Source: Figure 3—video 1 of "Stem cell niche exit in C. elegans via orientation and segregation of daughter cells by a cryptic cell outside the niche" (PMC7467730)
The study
The authors tag membranes and nuclei in the gonad of living adult C. elegans hermaphrodites and film how germ cells relate to two kinds of somatic cell: the distal tip cell (DTC), which is the stem cell niche at the distal end of the gonad, and Sh1, a gonadal sheath cell.

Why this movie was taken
It is part of the basic description of germ cells and their somatic contacts in young adults, with no RNAi treatment. Yellow is the DTC membrane (lag-2p::mTagBFP::PLCδPH). Magenta is germ cell membranes (mex-5p::GFP::PLCδPH). Cyan shows two things: germ cell nuclei (H2B::mCherry, histone) and the Sh1 membrane (mKate2::INX-8). White arrows mark three germ cells the authors followed; one, at the bottom, is obscured by the DTC. Single panel; maximum projection of 0.25 µm confocal slices through the superficial 5 µm of the distal gonad, one image every 5 min, worm lightly anaesthetised. The caption gives a 10 µm scale bar; no clock is visible in the frames supplied.

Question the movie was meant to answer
What do the marked germ cells do over time, and where do they lie relative to the DTC and Sh1?

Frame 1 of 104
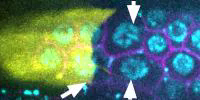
The distal gonad is a stem cell niche. The DTC caps the germline and, in other work, its Notch ligands, including LAG-2, activate GLP-1/Notch in the germ cells it touches, keeping them mitotic and undifferentiated. Germ cells displaced proximally lose that signal and eventually enter meiosis. They are only partly enclosed by membrane, opening onto a shared cytoplasmic core, the rachis. Sh1 wraps the germline proximally and couples to germ cells through gap junctions containing INX-8. The movie can therefore ask whether germ cells at the niche edge divide, and which somatic cell each daughter ends up touching.

At the start, the DTC covers several distal germ cells and ends at a fairly sharp margin, with a thin process reaching from it between germ cells. Two marked germ cells lie just beyond this margin, and the third is hidden beneath the DTC. The two visible ones have larger nuclei than their proximal neighbours, with dimmer, patchier H2B; they are probably late in the cell cycle, perhaps nearing prophase, but neither shows a metaphase plate or separating chromosomes. Diffuse mKate2::INX-8 and brighter patches along their borders suggest that Sh1 already reaches them, although its edge is hard to separate from histone signal in the same channel.

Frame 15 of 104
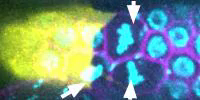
All three marked germ cells have entered mitosis, confirming the late-cell-cycle reading of the two visible ones. Their diffuse H2B has compacted into dense, ragged bars, as expected when condensin packs chromosomes and spindle microtubules gather them. All three bars look like late prometaphase or metaphase, with no separated chromatids or cleavage furrow. The two proximal bars lie roughly across the gonad, so if they are plates seen edge-on, their spindles probably point distal–proximal and could place one daughter nearer the DTC. The third cell's bar, half under the DTC margin, lies nearly along the gonad instead, so its spindle may point across the gonad and place both daughters along the margin.

The whole image is brighter, so chromatin shape is the stronger evidence. Proximal neighbours keep round, interphase-like nuclei, so mitosis is local. Clustering of germ cell divisions in space and time has been reported before, with local signalling among germ cells one proposed cause [PMC7559772]. Shared rachis cytoplasm is a weaker explanation during mitosis itself, because cells are reported to close their bridges to the rachis in M phase; anaesthesia could also make stages overlap. The DTC margin has barely moved, and INX-8 patches still border the two proximal cells, consistent with them dividing beside the DTC under Sh1.

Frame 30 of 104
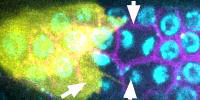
The two proximal marked cells have passed from metaphase into late anaphase or early telophase. Each single plate is now two compact H2B masses inside one cell outline, with no clear membrane partition yet. APC/C has probably triggered separase to cleave cohesin, letting the spindle pull sister chromatids apart. This happened within one 5 min step, so anaesthesia has not blocked the transition; elsewhere, mitosis in these germ cells averages under 6 min [PMC11706408]. Both pairs separate roughly distal–proximal, supporting the predicted spindle direction. The lower cell's distal set is smaller and dimmer, more likely deeper in the gonad than unequally segregated.

The third cell has probably divided too. Where its bar lay, allowing for the shift of the whole gonad, there are now two masses: a bright, compact one at the DTC margin and a small, dim one farther round the margin. They flank the old plate site about as far apart as the other sister pairs, and their axis runs across the gonad, as the bar's tilt predicted. The dim mass is smaller than an interphase nucleus and is probably a deeper sister, though a change of focus could have exposed other chromatin. All three cells being at nearly the same stage strengthens the case for linked timing.

The chromatin of both proximal cells remains outside the main DTC cap, though a thin DTC process reaches toward the lower cell. INX-8 patches persist beside the dividing cells, consistent with continued Sh1 contact.

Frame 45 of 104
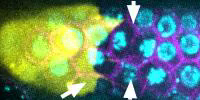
Both proximal marked cells are exiting mitosis and being partitioned into daughters. Their H2B masses are no longer smooth and compact: they have become lobed, and the upper distal set has a dim centre, so chromatin is probably decondensing in telophase as Cdk1 activity falls and nuclear envelopes re-form. In the upper cell the two sets lie farther apart, mainly because the distal one has shifted toward the DTC. Germ cell membrane now runs between the lower daughters and shows faintly between the upper ones, consistent with an actomyosin furrow. Germ cells are reported to close their bridges to the rachis in M phase [PMC7559772], so these daughters may have to reopen them, which this superficial projection cannot show.

Each pair now lies distal–proximal. The distal daughters are closer to the DTC but still outside its main cap, although fine DTC processes reach toward them. INX-8 patches near the lower distal daughter suggest that Sh1 contact persists through division. The third cell's brighter chromatin set keeps its place at the DTC margin, partly under the DTC, and is still compact and bright, as expected of a telophase daughter. Its dim partner is no longer visible, probably because it lies deeper or out of focus, so that division remains probable rather than certain.

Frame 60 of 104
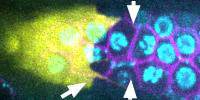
The two marked pairs are finishing telophase and perhaps approaching G1. With Cdk1 activity presumably low, chromatin is loosening within re-forming nuclear envelopes: H2B in the upper daughters has opened into C-shapes around dim centres, probably re-forming nucleoli. The lower proximal set is still lobed, and its distal sister too dim to stage. Proximal neighbours, which did not divide, keep rounder, ring-like interphase nuclei.

Continuous germ cell membrane now separates the upper daughters. Membranes look sharper across the field, so focus contributes, but a complete surface partition fits finished furrow ingression. Each distal daughter remains between the DTC cap and its proximal sister. INX-8 now forms a more continuous arc along the border between the two distal daughters, probably Sh1 there, while a fine DTC process runs along the other side of the lower one, so this daughter may contact both somatic cells.

The third cell's visible chromatin, still half under the DTC margin, has loosened on the same schedule: its solid mass is now lobed around a dim centre, like the upper daughters. That favours reading it as a daughter nucleus leaving mitosis while still touching the DTC. Its sister is not visible.

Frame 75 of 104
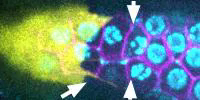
The sister germ cells are still rebuilding their nuclei as separate daughters, probably in late telophase to early G1. In the upper pair, H2B has opened from C-shapes into clumps around dim centres, and the lower proximal nucleus shows deeper clefts. These clumps are probably decondensing chromosome territories inside lobed nuclear envelopes that nuclear import has yet to inflate. Proximal neighbours remain round.

Unbroken germ cell membrane still separates the upper sisters, and their division axis stays distal–proximal. The gonad has drifted distally as a whole, so the daughters have not clearly moved into the DTC cap, although the upper distal one abuts its margin and a thin process flanks the lower.

INX-8 between the two distal daughters has resolved from an arc into bright patches at both ends of their border. Sh1 or its gap junctions may be rearranging there, but a focal shift could look similar; the lower distal nucleus has faded too. The third cell's visible nucleus, partly under the DTC margin, now has a clearer ring of H2B around a dim centre, keeping pace with the marked daughters, which supports its having left mitosis with DTC contact.

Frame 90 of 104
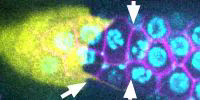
The marked sisters are still reassembling their nuclei, probably in late telophase to early G1. In the upper distal daughter, the H2B clumps have merged into thick, folded lobes with deep clefts, while its proximal sister keeps separate clumps. The lower proximal nucleus has partly filled its clefts. Chromosomes are probably decondensing and their territories coalescing as the envelopes expand, but none of these nuclei yet matches the round interphase neighbours, about 20 min after the late-anaphase images. Faint H2B spots return in the lower distal daughter, supporting my view that depth, not chromatin loss, made it dim.

The DTC, daughters and neighbours shift slightly together, mostly across the gonad, so no daughter has clearly entered or left the DTC cap. INX-8 patches remain at both ends of the border between the distal daughters; persistence over one 5 min step is compatible with stable Sh1-associated contacts but cannot rule out slower rearrangement. The third cell's visible nucleus stays at the DTC margin with a dim-centred ring of H2B, and its presumed sister remains unseen.

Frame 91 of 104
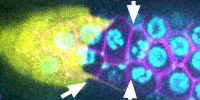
The marked germ cells and their somatic neighbours show no change, because the same acquired image is still on screen. The upper distal daughter keeps its folded H2B lobes, its proximal sister keeps separate clumps, and the germ cell membrane still runs between them. The DTC margin, the third cell's nucleus beside it and the INX-8 patches by the distal daughters are also where they were.

This match, down to the fine texture of H2B, therefore carries no biological time. It does not indicate that nuclear reassembly has paused, and late telophase to early G1 remains the best reading for the visible daughters.

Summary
The DTC caps the distal germline and, as known from other work, sustains mitotic germ cells through Notch signalling. Sh1 contacts germ cells more proximally. At frame 1, two marked cells just beyond the DTC margin have large nuclei with patchy H2B, probably late in the cell cycle; the third is under the DTC. By frame 15 all three hold late-prometaphase or metaphase bars. By frame 30 the two proximal cells are in late anaphase or early telophase, aligned roughly distal–proximal, and the third has probably split across the gonad along the DTC margin. By frame 45 membrane is partitioning the proximal sisters, and by frame 60 it is continuous between the upper pair. From frames 60 to 91 the clearly visible daughter nuclei remain lobed or clumped, probably in late telophase to early G1, and both distal daughters stay outside the main DTC cap.

The movie holds seven images, each shown for about 15 frames; at 5 min per image it spans 30 min.

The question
The movie answers this partly. Two marked cells clearly divide, close together in time and roughly along the distal–proximal axis. Each leaves one daughter beside the DTC cap and its sister farther proximal. A fine DTC process flanks the lower distal daughter (frames 60–91), so it may touch the DTC without being enclosed. The third cell probably divides too: its bar becomes two masses on either side of the plate site (frame 30), and the brighter one, still partly under the DTC, loosens into a lobed, dim-centred nucleus alongside the other daughters. Its dim sister is seen only once.

INX-8-like patches border the cells throughout, consistent with Sh1 contact during division. However, histone shares that channel and Sh1's edge is indistinct, so which daughters Sh1 covers remains an inference. Later work also reports that this mKate2::INX-8 fusion itself shifts Sh1 distally [PMC9473689], so Sh1's position here may not be wild type. No daughter's fate or loss of Notch signalling is shown.

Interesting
1. Three neighbouring cells enter mitosis nearly together while proximal neighbours stay in interphase. Clustered divisions are known in this germline [PMC7559772]; shared ancestry or local signalling might link their timing. The synchrony is clear at 5 min resolution, but with one cluster chance remains possible. Test: lineage tracing, and timing of many neighbouring pairs against distant pairs.

2. The two cells just outside the DTC divide roughly distal–proximal, whereas the third, at the margin itself, probably divides across the gonad. Sh1 contact, the DTC or cell shape might orient them. I am confident of the first two projected axes, moderately of the third, but not of the cause; the faint lower distal chromatin suggests a tilt into the gonad. Test: measure spindle angles in 3D against distance from each somatic edge, then displace or ablate Sh1.

3. INX-8-like signal along the border between the two distal daughters is an arc at frame 60 and end patches from frame 75. Sh1 contacts may be remodelled after division; my confidence is low, because focus could mimic this. Test: separate INX-8 and histone colours, image full depth, and use an independent Sh1 membrane marker.

